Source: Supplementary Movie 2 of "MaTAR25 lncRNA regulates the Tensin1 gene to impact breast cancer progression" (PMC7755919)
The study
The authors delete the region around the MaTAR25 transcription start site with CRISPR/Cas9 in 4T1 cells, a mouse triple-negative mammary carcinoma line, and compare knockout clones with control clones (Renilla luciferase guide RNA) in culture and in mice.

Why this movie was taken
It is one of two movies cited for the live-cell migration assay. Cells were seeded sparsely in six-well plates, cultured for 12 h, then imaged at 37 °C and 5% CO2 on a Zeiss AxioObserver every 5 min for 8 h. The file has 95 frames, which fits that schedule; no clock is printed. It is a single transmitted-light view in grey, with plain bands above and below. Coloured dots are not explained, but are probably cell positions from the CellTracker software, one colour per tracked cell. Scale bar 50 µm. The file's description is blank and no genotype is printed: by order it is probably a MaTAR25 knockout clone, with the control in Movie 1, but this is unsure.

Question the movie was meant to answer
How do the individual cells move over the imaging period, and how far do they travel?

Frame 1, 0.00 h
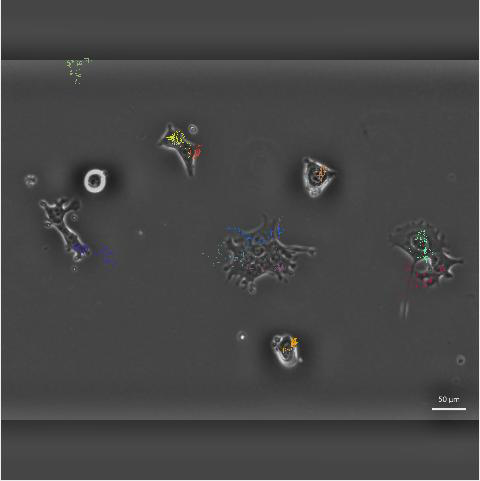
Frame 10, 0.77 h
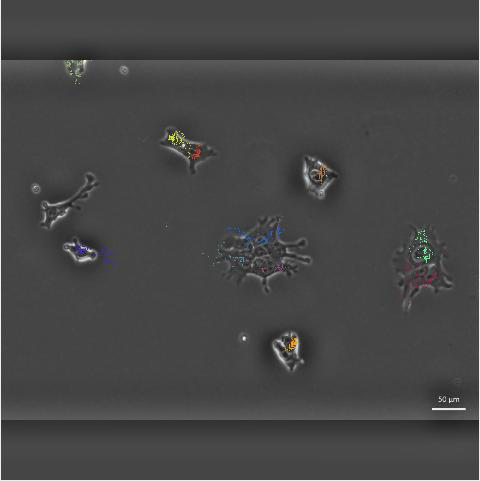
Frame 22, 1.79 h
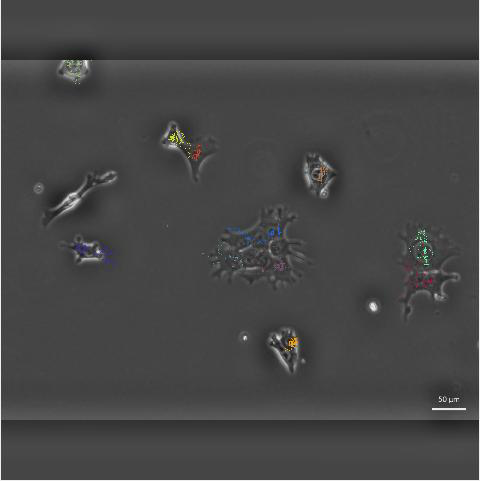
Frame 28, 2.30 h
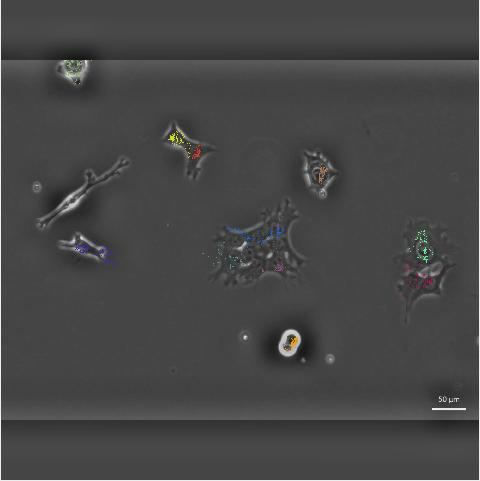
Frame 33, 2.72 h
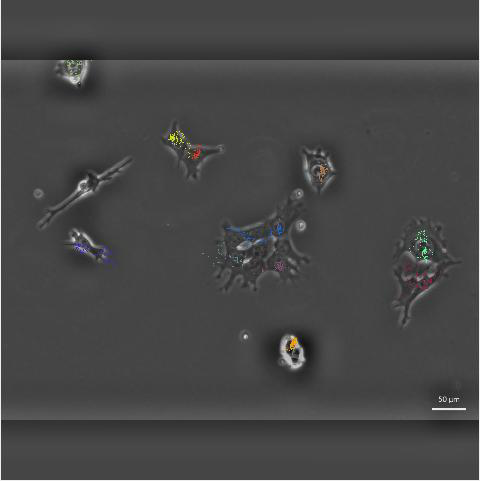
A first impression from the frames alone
The right-hand lower cell may repeatedly reoccupy an old adhesion track, starting with faint parallel marks present before the process arrives. Seen: at 0.00-0.68 h short, faint parallel marks lie on the dish below this cell, apparently separate from its body. From about 0.68-0.77 h a process occupies roughly that place. The process is withdrawn by 3.40 h, another extends downward by about 4.0 h, and the later thread and bulb (5.9-6.4 h) are refilled by 6.72 h. The final lower fingers lie along nearly the same line. The notes describe only the later bulb. Known from other work: retraction fibres and adhesion remnants can persist and guide re-spreading. Inference: a left-behind track may act as a spatial memory that keeps protrusions on old ground, giving much protrusion with little travel. The marks might instead be the tip of a process whose connection is too thin to see.

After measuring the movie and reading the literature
Marks on dish are cell's own tail tip
Two faint marks that seemed to lie on the dish below a cancer cell are very probably the tip of that cell's own thin tail, and the process that later empties and returns there does not need a memory of old ground.

What could not be tested comes first. The movie is compressed transmitted light of one cell pair, so adhesion remnants cannot be stained, tails cannot be cut, and no null for protrusion direction over many cells was made. Why the process returns to one line is therefore open.

What can be judged is the pair of marks, and they are very probably not a left-behind track. They are there from frame 1, and a cell finger joins them at frames 8-10. In frame 1 a dark line is found in every row between cell and marks. Its lowest part lies beside a codec block edge, but it is darker than all 92 block-edge columns of blank dish in that frame. Over eight unique frames the line beats every blank column in five, nearly so in two, and is not detected in one. The marks also slide about 8.5 µm towards the cell in 40 minutes after drift correction. Later a thread seen whole breaks into short pieces that look the same. The first reader named continuity at frame 1 as the refuting result, and it is very probably met.

The cycles are real: the lower edge goes out to y 330, back to 296, out to 349, back to about 297 and out to 340, with the tip mostly between x 402 and 411 in all three outward phases. In two of the three the process rejoins a piece of itself still lying ahead, and in the last the bulb then moves with it. I infer that a tail stayed attached. Against this, no thread was detected at frames 71-78, though passing debris spoils that test. Only one phase is a return after full withdrawal. It came as a broad lobe, and a faint trace on the old line beats blank dish in two of three frames, again on a block edge. That leaves room for a residue, but one event cannot carry a memory claim. The pair has a neighbour above and free dish below, and four of four other groups hold their long axes about as well or better.

Movie 1, probably control, has one example of a tether that a cell later spreads along, so nothing ties this to the knockout.

The paper does not discuss it, although Supp. Fig. 2d shows the marks. Re-spreading along retraction fibres and return to own footprints are published with controls. The result is ordinary, with a compression trap worth noting.

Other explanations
1. Left-behind track used as memory (first reader). For: tip x repeats within about 10 px in 3 of 3 phases; after the full withdrawal a trace remains at x 407, beyond all blank block edges in 2 of 3 frames (-1.32 in frame 42, -0.91 in frame 43; not in frame 41). That trace could be a residual tail, a residue, or stale codec data on a block edge. Against: the marks move and are linked to the cell; the first re-extension is a lobe 20-35 px wide; only 1 of 3 phases is a return after full withdrawal, and hitting a 10 px window on a roughly 60 px front has a chance near 1 in 6 (inference). About 4% for static marks, 12% for memory shaping direction.
2. Invisible matrix footprint: not visible in transmitted light, untested. About 15% as a contributor.
3. Persistent axis or contact inhibition in the pair. For: concentration of tip angle R is 0.67 here and 0.65-0.88 in 4 of 4 other groups, and profile correlation at 24 frames is 0.44 here against 0.51-0.69, so this pair is not unusual. Against: masks touch debris and the scale bar, so the comparison is rough.
4. Stage drift: rejected, debris drift about 4 px against edge movements of 30-50 px.
5. Pure codec ghost: rejected for the marks (smooth motion, later joined), accepted for the apparent gap.

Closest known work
Nearest, opened: PMC7614879 (passages): retraction fibres are a memory of interphase shape and daughter cells re-spread along them; the same principle, but after mitosis. PMC8257581 (opened): cells leave fibronectin/laminin footprints and turn back into visited ground; same idea with controls, for whole-cell paths on micropatterns. PMC10431708 (opened): breast cancer cells follow membrane tracks from fibroblast retraction fibres; a different depositing cell. PMC4167701 (opened): lamellipodia repeatedly advance over filopodial adhesions; smaller and faster. PMC11081009 (abstract only): retraction fibres with vesicle-like swellings, like the bulb. PMC2927909 (abstract only): contact inhibition of locomotion. Left as new here: nothing firm; only an interphase example in one 4T1 pair.

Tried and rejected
First line test had a contaminated blank region (p about 0.08-0.23, frame 7 0.23) and was replaced. First debris window missed the particle, corrected. First polar analysis had wrong centres, redone. Rises per direction were too noisy to use. Late-gap thread test at frames 71-78 found nothing, with a null spoiled by debris. Not run: direction null over many cells, Movie 1 line null, uncompressed data.

